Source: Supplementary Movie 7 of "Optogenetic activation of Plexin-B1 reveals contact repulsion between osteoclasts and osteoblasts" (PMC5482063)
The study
The authors grow mouse osteoclasts, made from bone marrow macrophages, beside osteoblasts or the mouse osteoblastic line MC3T3-E1, film the cells as they migrate and meet, and test what the receptor Plexin-B1 does. Osteoclasts express its ligand, Semaphorin 4D. The two cell types start in neighbouring chambers of a culture insert; lifting the insert lets the osteoblastic cells move into the gap.

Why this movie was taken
It is one of two movies of MC3T3-E1 cells in which Plexin-B1 was removed with CRISPR/Cas9. By the order in the text it is probably clone KO2, with KO1 in Movie 6, but the file does not say so. It is single-panel phase contrast (10x objective) with no fluorescent marker. The paper describes osteoclasts as large cells with several nuclei; no cell is labelled in the frames. The printed clock runs from 00:00:00 to 01:00:00, read as one hour, so about 2 min per frame over 31 frames. The length of the scale bar is not given.

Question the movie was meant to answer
How do osteoblastic cells without Plexin-B1 behave, in shape and movement, around osteoclasts?

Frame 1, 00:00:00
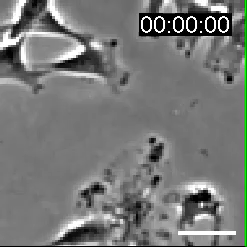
Two bone cell types are meeting in a nearly open gap. Osteoclasts are large, multinucleated cells that resorb bone and carry Semaphorin 4D; osteoblastic MC3T3-E1 cells belong to the bone-forming lineage. In other work, Semaphorin 4D binding to Plexin-B1 on osteoblasts activates RhoA and restrains osteoblast differentiation (PMC4138210); RhoA drives actomyosin contraction and alters motility. These MC3T3-E1 cells lack Plexin-B1, so the movie probes how they shape their protrusions and move around osteoclasts when that route is missing. Contact, adhesion and other signals could still act.

At the start, the cells facing each other across the gap are apart, with bare substrate between them. The upper-left cells are drawn into dark, thick arms with bright phase halos, joined around an empty space; their smooth, inward-curved edges suggest tension between adhesion points. One arm ends in a thin, low-contrast fan tipped with dark spots, probably a lamella anchored or extending there. These are probably the osteoblastic cells. The broad, flat, granular cell below, and perhaps a similar one at upper right, may be osteoclasts, but no nuclei can be counted, so identity is provisional. Another smooth, dark cell already lies against the lower flank of that granular cell. It looks osteoblastic, but sits on the osteoclast side and could be a mononuclear cell of that lineage. The dark clumps along the granular cell's margin could be thicker edge folds, adhesions or vesicles. One frame cannot show whether any edge is advancing or retracting.

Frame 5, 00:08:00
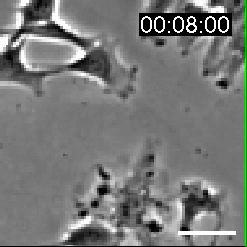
The two cell types are still out of contact, but their edges behave differently. The probable osteoblastic cell above is extending slowly and persistently: its thin fan moves a short way into the gap and the thicker cytoplasm follows, while the arms keep their curved, taut edges around the open space. This fits actin polymerization pushing a lamella outward, with adhesions holding the ground gained and actomyosin tension maintained behind. Losing Plexin-B1 has clearly not abolished protrusion or contractile shape, although there is no control here for comparison.

The granular cell below, the possible osteoclast, remodels its margin much faster. Its dark clumps change shape and place between successive frames, which favours actin-rich ruffles folding and collapsing over the stable adhesions I allowed earlier; moving vesicles remain possible. Its pointed front thins, and the dense material there draws back, leaving a faint tip, so this sector looks like it is flattening or beginning to withdraw. Because this happens across bare substrate, touch between the two cells cannot explain it.

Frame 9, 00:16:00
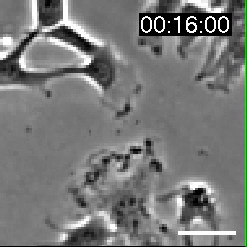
The gap is closing from both sides, still without visible contact. The probable osteoclast has broadened its front: its separate ruffling patches link into a nearly continuous, folded arc facing the other cell, and flat cytoplasm fills in behind it. Its leading tip barely moves while the flank beside it advances, so this is mainly lateral spreading, probably driven by branched actin assembly. Dense material returned to the faint tip within minutes, so my suggestion that this sector was withdrawing was wrong; it was one turn of a ruffling cycle.

The probable osteoblastic cell keeps pushing its thin fan toward that front, with its thick cytoplasm following and the arms behind straightening and thinning under probable tension. Its approach accounts for most of the narrowing at the closest point. Lacking Plexin-B1, it shows no avoidance at this distance, but neither contact nor a receptor-bearing control has tested that yet.

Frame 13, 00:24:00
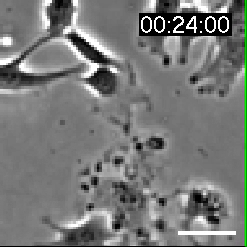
The two cells now appear to touch, and the osteoblastic cell does not recoil. Between 18 and 20 minutes its fan narrows into a thin process whose tip reaches the probable osteoclast's front, and the tip is still there at 24 minutes. Without Plexin-B1, this cell has no fast Semaphorin 4D-driven collapse to show through that receptor, but four minutes without a control is weak evidence. Phase contrast cannot tell true adhesion from overlap.

The osteoclast's front reorganizes as they meet: its continuous ruffled arc breaks into scattered spots, the far flank pulls in, and dense material gathers into a compact, ring-like fold beside the contact, perhaps a closing ruffle. Contact may have redirected actin assembly, but this could be another ruffling cycle.

Behind the fan, the thick cytoplasm separates into an elongated and a compact, rounded body. What I called arms of one cell may therefore be two adjoining cells sliding apart under tension.

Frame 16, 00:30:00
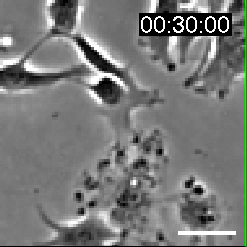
The osteoblastic cells are consolidating their apparent contact rather than backing away. Ten minutes after first touch, the thin process has widened into a smooth band reaching the probable osteoclast's front. A second branch pushes sideways along open substrate, leaving a taut, concave edge between them. Both cell bodies behind follow by similar amounts. Each is held by its own link, drawn thin: the elongated body to the cell above it, the compact body to a cell behind it. This looks like ordinary crawling: protrusion ahead, traction on adhesions, then contraction bringing up the body. The side branch could be normal exploration or the start of a turn.

The osteoclast also holds its ground. Its ring-like fold broke up within two minutes into shifting spots, so it now looks more like a passing ruffle than a lasting response to contact. Dense material briefly lines a thin bridge to the neighbouring granular body, perhaps a lobe of the same cell, then clears.

Persistence without Plexin-B1 fits loss of a repulsive signal, but there is still no control here, and overlap could mimic adhesion.

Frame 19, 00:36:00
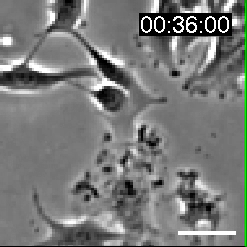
The osteoblastic front is pressing further into the probable osteoclast's front, and neither side recoils there. The smooth band has lengthened past the former edge, while the osteoclast's ruffles now sit on both sides of it, leaving a notch with little dense material. Local contact may be quieting osteoclast ruffling while the flanks stay free to protrude. Alternatively, one thin sheet is sliding over or under the other, which phase contrast cannot distinguish.

Behind the contact, the elongated body moves forward and its rear thins into a tail, consistent with traction at the front and contraction behind. The side branch forks, sends a fine prong toward the upper-right granular cell at 32 minutes, then loses it by 34. It ends as a narrow, dark-tipped spike that has barely advanced, so it now looks more like filopodium-like probing than the turn I suggested.

The smooth cell on the osteoclast's lower flank polarizes the other way. A thin process that began budding around 12–16 minutes lengthens quickly over bare substrate, outside the osteoclast's edge, while the body stays put. This could be the new front of a cell preparing to leave, or exploration of free space.

Invasion of the osteoclast's territory suits a missing repulsive cue, but does not prove it. The granular body beside the osteoclast also keeps ruffling, without visible osteoblastic contact, so ruffling does not depend on it.

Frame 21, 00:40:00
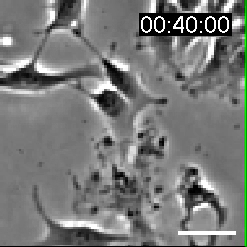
The osteoblastic cell keeps driving into the osteoclast's front, and its bodies are catching up. The smooth band splits the ruffled margin more deeply, with a bright edge now running along its flank, which suggests a real thickness step there. The elongated body slides forward as its tail draws out longer and thinner, so the rear is probably held by adhesions while traction and contraction pull the body on. The side spike stays put. Twenty minutes after apparent contact there is still no recoil, consistent with a missing repulsive response, though without a control.

The osteoclast redistributes its ruffles without retreating: patches persist on both sides of the band while dense material on its far flank disperses into spots.

The neighbouring granular body changes most, opening from a compact mass into an arch around an enlarging clear space. Contraction between adhered arms could produce this, though a large vacuole is possible. No osteoblastic process visibly touches it, so contact with one is an unlikely trigger.

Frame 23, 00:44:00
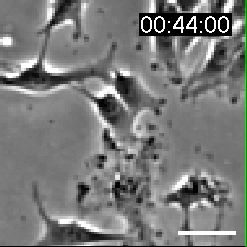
The elongated osteoblastic body has completed a crawling cycle by letting go at its rear. Its long tail still links it to the cell above at 42 minutes, but by 44 the link is gone: the body's back end is blunt and further forward, and the cell above keeps only a short stub. Release within one frame suggests that tension broke or peeled off the last attachment. At its front, the side spike forks and then shortens into a broader, dark-tipped edge, so that probing is turning into a wider lamella.

The compact body beside it now stretches along the band, so its thick cytoplasm leads the contact while a separate strand still ties it to the cell behind. The band stays lodged in the osteoclast's front but has stopped visibly gaining ground. The ruffled patch between band and spike shrinks to a strand and spots, while a dense fold persists along the band's other side. This could be local withdrawal by the osteoclast or another ruffling cycle.

The smooth cell on the osteoclast's lower flank begins to follow its long process, its body shifting away as its rear tapers toward the osteoclast. The neighbouring granular body flattens sideways as its arms thin to threads, favouring retraction between anchored points over the vacuole I allowed earlier.

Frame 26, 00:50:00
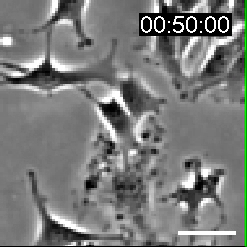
The osteoblastic bodies keep moving toward the osteoclast. Both dark bodies creep forward. The formerly elongated one, which has let go of the cell above, flattens into a paler wedge behind the side lamella, consistent with spreading as it pulls up behind a front that barely moves. The other, formerly compact and now elongated, is the lead body; a thin strand still ties its rear to the cell behind. Ahead of it, the band narrows into a fine stalk reaching the osteoclast's granular interior, with no recoil after 30 minutes of apparent contact.

On the osteoclast's lower flank, the smooth cell does move off. Its body slides away along its long process faster than the lead body advances, leaving a thin tail that still reaches the osteoclast. This is polarized migration with the rear held by adhesion. It could be repulsion through some other cue, or simply movement into free space; the cell's lineage is uncertain.

The osteoclast stays put. Its dense spots move back into the bay beside the band, so the earlier loss there looks like a ruffling cycle rather than withdrawal. Ruffles persist on the other flank too, arguing against general suppression by contact.

The neighbouring granular body gathers in by 46 minutes, then becomes star-shaped and sends a dark-tipped arm over bare substrate by 48–50. This suggests contraction followed by new actin-driven protrusion, without visible osteoblastic contact.

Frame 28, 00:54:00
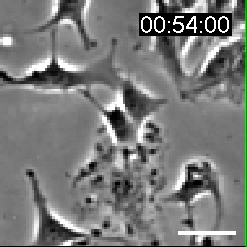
The lead osteoblastic body keeps crawling into the osteoclast's front while still tethered behind. The body advances as its strand to the cell behind draws out into a longer, straight line, so this attachment persists and probably bears tension. Its fine stalk can no longer be followed: the body now has a blunt front with osteoclast spots just ahead of it. The stalk may have shortened, been taken up by the advancing body or become hidden by ruffles. Because the body itself does not retreat, this is not whole-cell recoil. The side lamella tapers to one point, like a stabilized or tensed edge.

The cell behind has two rear strands that merge into one by 54 minutes as its centre moves forward, suggesting rear contraction.

On the osteoclast's lower flank, the smooth cell continues away. Its body gathers toward the base of its long process and the tail left behind thins, with osteoclast spots now beside that tail. The osteoclast itself holds its position, rearranging ruffles on both flanks. The neighbouring granular body pulls in its star-like arms by 52 minutes, then forms a rounded, folded front on thin legs, so the arm I described was short-lived exploration.

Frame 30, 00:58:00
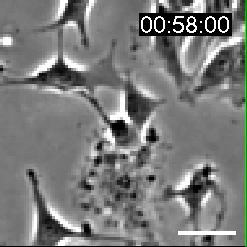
The lead osteoblastic body is pulling its rear up faster than its front can advance. Its dense back end moves clearly toward the osteoclast while its blunt front gains only a little, so the body becomes about a fifth shorter and more compact. This fits rear contraction against a front slowed by adhesion or by the osteoclast's bulk. The tether to the cell behind lengthens yet still holds. That cell's centre also moves forward, its trailing arm thinning and its straight strand to the cell above shifting with it, so this group keeps travelling in the same direction. The side wedge, no longer tied to the cell above, spreads broader beside the lead body.

The osteoclast's dense material first lines the advancing front, across a bright seam at 56 minutes, then breaks up. That seam favours two edges abutting, though overlap remains possible. Beside the side wedge, its ruffles condense into one compact spot, another local rearrangement without retreat. A dense clump also fills ground beside the tail of the departing smooth cell, whose body is now slowing.

The neighbouring granular body collapses its rounded fold and becomes star-shaped again, with a dark-tipped arm toward the osteoclast. Nearly 40 minutes after apparent contact, the lead group shows no whole-cell recoil, but there is no control either.

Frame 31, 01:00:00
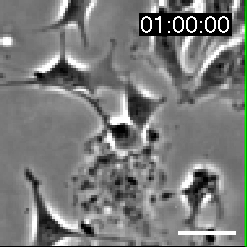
The hour ends with one osteoblastic group still moving toward the probable osteoclast and its lead body wedged in that cell's front. The compact body edges forward with a rounded front, its tether still attached, while the cell behind gathers a dense lump at the base of its thinned trailing arm, consistent with rear contraction. A bright rim now nearly encircles the front and flank of the lead body, probably because it has become thicker and rounder as it pushes against resistance. This rim is partly a phase halo, so it cannot settle abutment versus overlap.

The osteoclast keeps its place. Its ruffles reach slightly further along the flank by the tether, while the compact spot beside the side wedge persists. The neighbouring granular body loses its arm toward the osteoclast within one frame and becomes compact; a dark patch left near the arm's tip could be residue or an osteoclast ruffle.

The smooth cell that began against the osteoclast's lower flank now sits clear of it, joined only by a thin tail, its body well away on bare substrate.

So the outcomes differ. The lead group protrudes, contracts and crawls, and for about 40 minutes of apparent contact neither it nor the osteoclast retreats, which fits lost repulsion. The lower cell, if osteoblastic, shows that departure is still possible without Plexin-B1. Only comparison with receptor-bearing cells, and labelled identities, can weigh these.

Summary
Two bone cell types meet as a gap closes. Osteoblastic cells crawl by pushing out thin lamellae, gripping the substrate and contracting their rears; the broad granular cell, probably an osteoclast, stays in place while its margin ruffles continuously. Semaphorin 4D on osteoclasts normally signals through Plexin-B1, which these MC3T3-E1 cells lack.

From 0 to 16 minutes the osteoblastic fan extends as the osteoclast's front broadens. Apparent contact begins at 18–20 minutes. By 40 minutes a smooth band splits the ruffled front, with two osteoblastic bodies following. One releases its tail from the cell above at 42–44 minutes and spreads into a wedge by 50. The other takes the lead, still tethered to a different cell behind it, and becomes compact and rounded by 60 minutes. Its fine stalk disappears from view after 50 minutes; the body does not retreat.

A second encounter ends differently. A smooth, dark cell lies against the osteoclast's lower flank from the start. It extends a long process over bare substrate, mainly from 28 to 40 minutes, then moves its body away along it, leaving only a thin tail at the osteoclast.

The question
Partly. The probable Plexin-B1-deficient cells remain branched and motile, approach the osteoclast and keep moving into its front for about 40 minutes after apparent contact, without whole-cell recoil. Contact and persistence show at 24 and 40 minutes; continued advance shows at 50 and 60. The osteoclast does not retreat either.

This fits loss of a repulsive signal, but the movie cannot show that Plexin-B1 loss causes it. There are no receptor-bearing cells here, identities are inferred, and phase contrast leaves abutment and overlap unresolved. The lower cell does leave; it may be osteoblastic or a mononuclear cell from the osteoclast side. Contact time alone is also weak evidence: in the study's Movie 5, probably the parental cells though not labelled so, an osteoblastic cell stays beside a granular cell for more than an hour before moving off.

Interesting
First, the lead body shortens and rounds against the osteoclast between 50 and 60 minutes. It may be meeting mechanical resistance, or responding to a cue independent of Plexin-B1. The shape change is clear, its cause uncertain. Traction force microscopy, a RhoA activity sensor and Semaphorin 4D-deficient osteoclasts could separate these.

Second, the lower cell polarizes away from the osteoclast before its body leaves. The movement is clear; whether it is repulsion, free-space migration or another cell type is not. Labelled MC3T3-E1 cells, and many contacts scored for approach and departure, would tell.

Third, the granular body beside the osteoclast alternates between arch, star and compact forms within minutes, without visible osteoblastic contact. This suggests intrinsic cycles of contraction and protrusion. I am fairly confident of the cycling, not of the cell's identity. Nuclear and actin labels, with low-dose blebbistatin or Arp2/3 inhibition, would test it.

Fourth, the osteoblastic cells advance as a chain, the lead body's tether lengthening as the rear cell follows. Tethers could transmit force or guide followers, or be passive retraction fibres. Confidence is low. Laser-cutting a tether, then checking for recoil and changed direction, would help.

